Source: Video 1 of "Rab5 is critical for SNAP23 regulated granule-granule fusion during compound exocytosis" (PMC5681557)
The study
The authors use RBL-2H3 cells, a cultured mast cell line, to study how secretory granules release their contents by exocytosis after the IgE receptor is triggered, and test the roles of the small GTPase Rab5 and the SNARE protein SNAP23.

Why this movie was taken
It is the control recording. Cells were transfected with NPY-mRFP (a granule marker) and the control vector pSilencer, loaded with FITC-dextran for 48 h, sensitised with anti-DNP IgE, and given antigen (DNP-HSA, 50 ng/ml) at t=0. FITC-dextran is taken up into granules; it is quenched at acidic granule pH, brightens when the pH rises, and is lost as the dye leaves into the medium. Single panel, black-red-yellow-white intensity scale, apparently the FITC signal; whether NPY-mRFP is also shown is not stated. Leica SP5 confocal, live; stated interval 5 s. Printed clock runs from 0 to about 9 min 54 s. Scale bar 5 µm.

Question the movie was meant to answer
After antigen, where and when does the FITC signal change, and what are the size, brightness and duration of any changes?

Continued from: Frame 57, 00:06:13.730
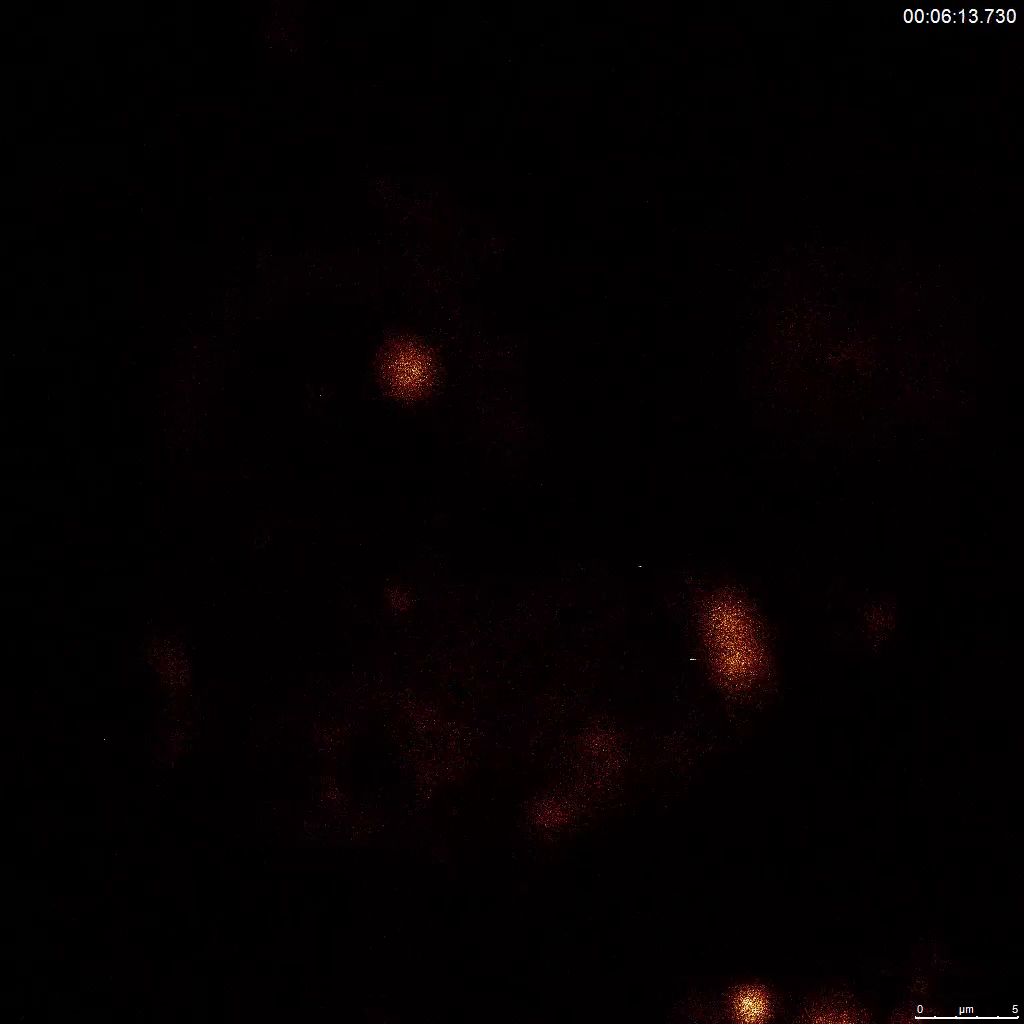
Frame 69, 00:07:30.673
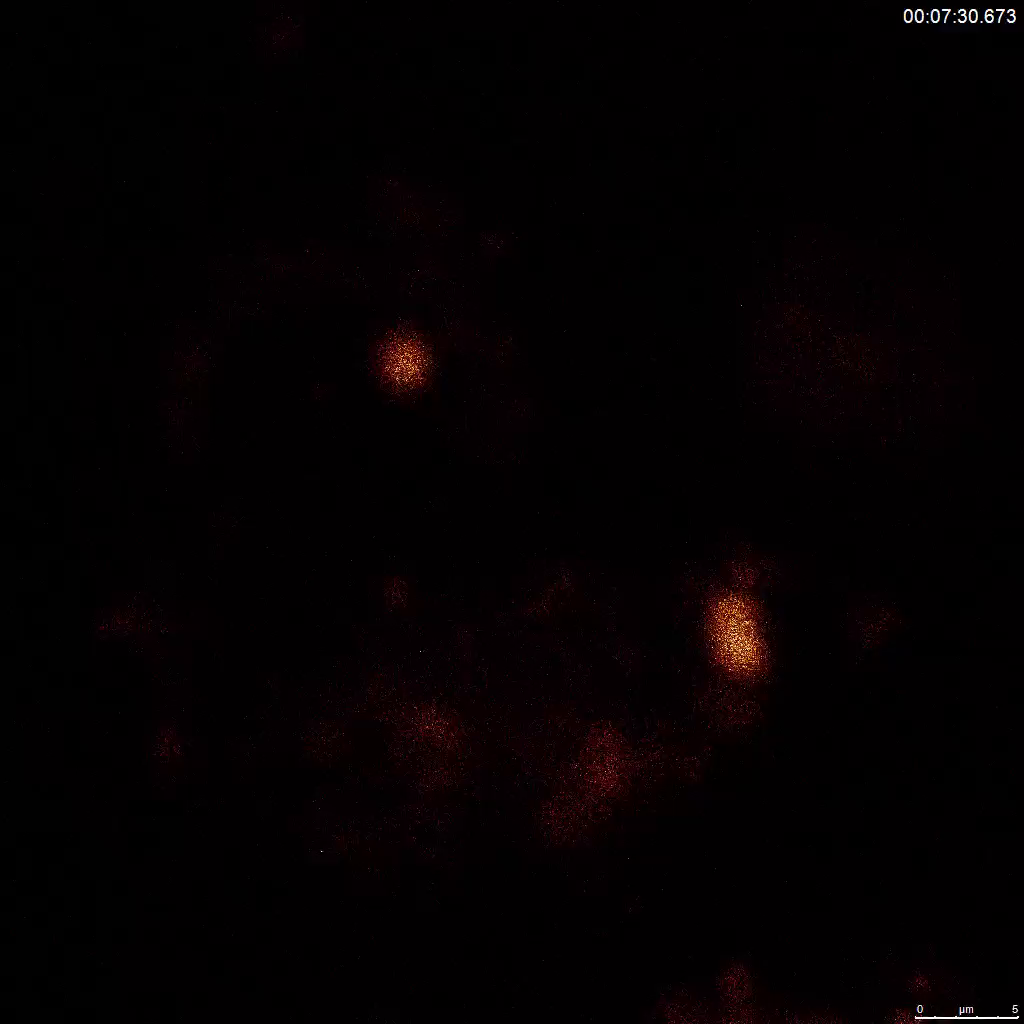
The compartment at the elongated cell's tapered end still retains dextran, but only part of what it held: its dimming by 374 s reverses only in part. Its lobe nearer the cell body brightens first, by 385 s. The whole structure then brightens and contracts to about 4 by 3 µm by 429 s, and holds to 451 s, with only about a third of its total signal at 319 s. The rounder neighbour's compartment stays nearly steady, so bleaching cannot account for the lasting deficit. Incomplete dextran release through a pore that narrowed or resealed fits best, although lasting reacidification would look similar. Lobes restacking in depth, or further fusion with a pH rise, could explain the recovery. A faint granule appears at its outer end by 451 s, too late to interpret.

The third cell gives further evidence of secretion. Its small granule dims by 407 s, a brighter two-lobed pair is there at 429 s, and by 451 s only a faint remnant is left. The remnant lies farther inside the field, so exit past the edge is less likely. Dextran release after a renewed pH rise fits best, though reacidification or movement in depth remains possible.

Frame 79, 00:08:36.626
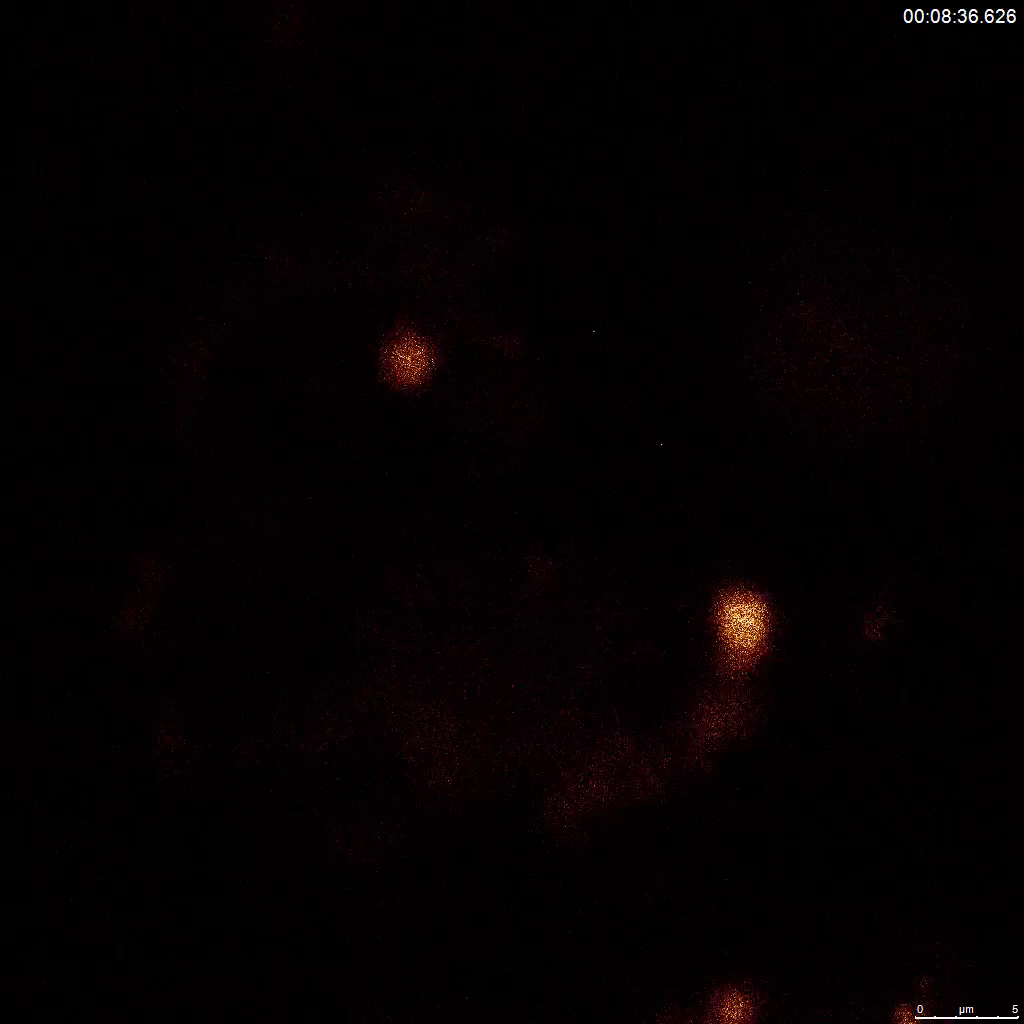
The fused-looking compartment at the elongated cell's tapered end keeps its dextran in a less acidic lumen and still does not empty. The faint granule at its outer end is no longer separate by 462 s, and that end is broader at 473 s. The granule may have been absorbed, although it never flashed and could have moved out of focus. The core then brightens by about 495 s and the body becomes rounder, about 3 µm across by 517 s, with a dim lobe toward the cell body. Further fusion or restacking could explain this; repeated reshaping without loss argues against a wide, open pore.

Granules in the broad part lose definition and fade into haze by about 484 s without flashing, so movement in depth is at least as likely as release.

The third cell's granule region relights between 506 and 517 s, suggesting a new pH rise or another granule entering view at the field edge. That weakens my earlier release reading: some dextran evidently remained in this cell, though not necessarily in the same granule.

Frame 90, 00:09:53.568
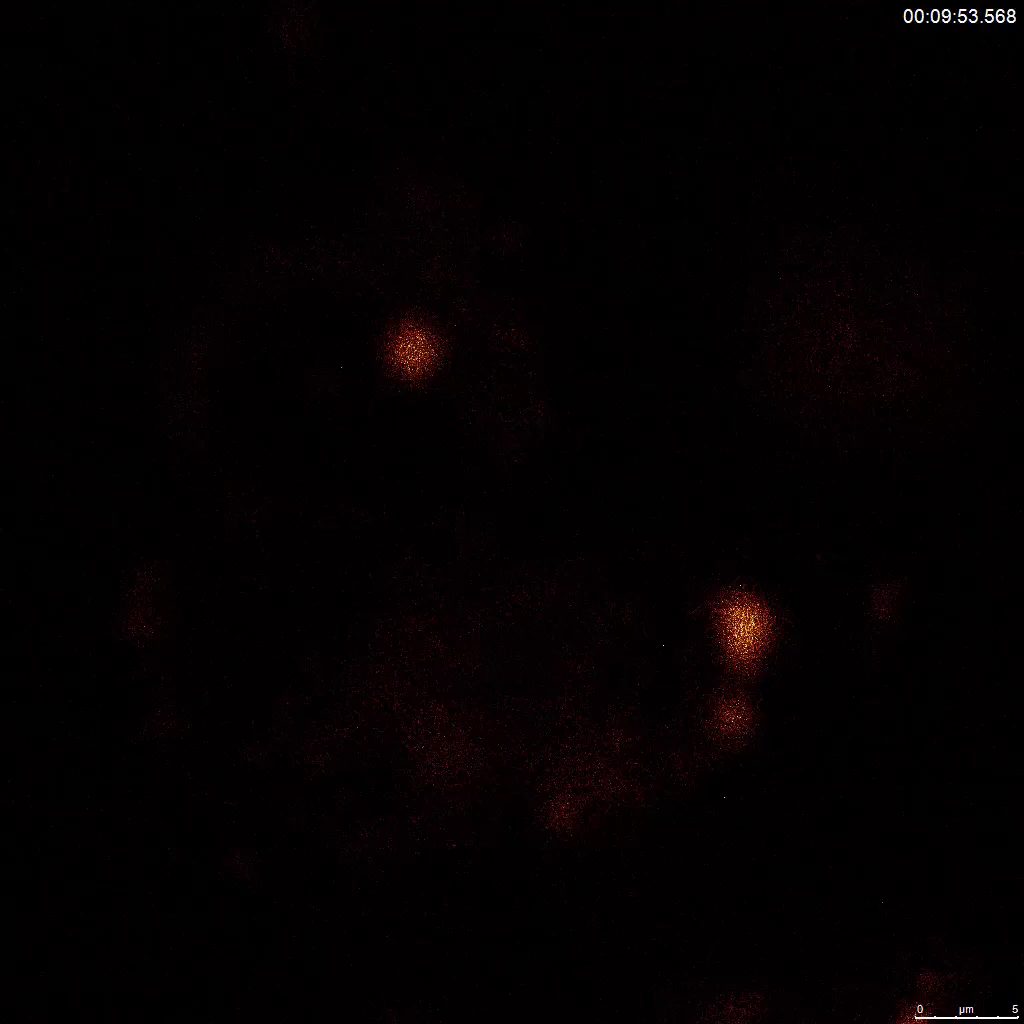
The elongated cell still holds bright dextran in its tapered-end compartment almost 10 minutes after antigen, so this structure has never emptied fully. It stretches to about 4 µm by 539 s, rebrightens at 550 s, and by 572 s a distinct granule appears beside its inner end. By 594 s the compartment is compact, with its total signal down by almost half since 550 s and the roughly 2 µm granule clearly separate. The granule may have lost acidity within the faint tail already there, or a loosely attached lobe may have pulled away; refocusing is also possible. This separation weakens my view of complete fusion: part of the cluster probably stayed as distinct granules. The rounder neighbour's compartment dims only slightly.

The third cell's relit granule fades mostly by 539 s, and then a granule about 1.2 µm across, about 1 µm away, flares at 550 s and is nearly gone by 572 s. Both are brief rises and falls consistent with dextran release, although the field edge leaves drift possible. A spot at the broad part's lower edge brightens by 550 s, then weakens without clearly emptying.

Across the recording, the giant body's flash near 99 s remains the clearest release; most later changes are slower, with dextran lost only in part.

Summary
RBL-2H3 mast cells keep FITC-dextran dim inside closed, acidic granules. Antigen crosslinks IgE-bound FcεRI, and in other work the resulting calcium and kinase signals drive SNARE-mediated fusion. An opening granule should lose protons and brighten, then dim as dextran escapes.

No clear release appeared before 88 s; most early dimming affected all cells together and reversed in part by 154 s, fitting a focus shift. By 99 s a dim round body, about 4.5 µm across and present since antigen addition, had lit up in the elongated cell's broad part; by 110 s it had gone, and its site stayed dark to the end, the best release event. From 165 s activity shifted to the tapered end. One granule stayed bright for over 30 s, then vanished by 209 s. Beside it, bright granules clustered and looked merged by 264 s. This cluster brightened at 319 s, lost about four fifths of its signal by 374 s, and afterwards regained only about a third of its peak, still holding some dextran at 594 s. A third cell, cut by the field edge, brightened and dimmed repeatedly after 187 s. The rounder neighbour's large compartment changed little after refocusing.

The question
Partly answered. The clearest change lies in the elongated cell's broad part: dim at 88 s, bright at 99 s (about 3 by 4 µm at half brightness, up to 6 by 7 µm with its blurred edge), and darker than before at 110 s. It therefore lasted under 22 s. Its size suggests a giant granule, perhaps built by earlier granule fusion, rather than several granules joining during release. A second pattern was smaller and longer: a 1.4 µm granule was bright from 165 to 198 s and gone by 209 s. A third was large and long: the 3–5 µm tapered-end cluster (from 187 s) stayed lit for minutes and lost most, not all, of its signal between 319 and 374 s. Long-lasting signals are what other work uses to recognise compound exocytosis in these cells (PMC6442490). The third cell's events (187–396, 352–418, 429–451, 517–539 and 550–572 s) are less certain. Sampling every 11 s, saturation, depth changes and no separate granule-marker signal limit timing, brightness and proof of fusion.

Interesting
1. The tapered-end cluster gained and lost lobes for almost seven minutes and released its dextran only in part. Its granules may join through narrow pores and open to the medium through a restricted or resealing one. I am moderately sure of the partial loss, but unsure of fusion, since lobes could overlap in depth. In one companion recording of Rab5-silenced cells a bright compartment also persisted for minutes, so persistence alone does not prove granule–granule fusion. Three-dimensional imaging with photobleaching of one lobe would test for a shared lumen.

2. Brightening lasted under 22 s in the giant body and over 30 s in a far smaller granule, so size alone does not set duration; fusion pores may widen at different rates. This is tentative, from two events. Faster imaging with a pH-insensitive dextran would separate pH change from dye loss; brief acid pulses outside the cell would show whether pores are open.

3. Large compartments existed at time zero and behaved differently. The giant dim one released completely; the bright one at the tapered end joined the cluster; the neighbour's persisted without releasing. The bright ones could be neutral endosomes or enlarged granules that are not ready to fuse. Their presence is certain, their identity unknown. NPY-mRFP with Rab5 or lysosomal markers, ratiometric pH measurement and unstimulated controls would distinguish these.

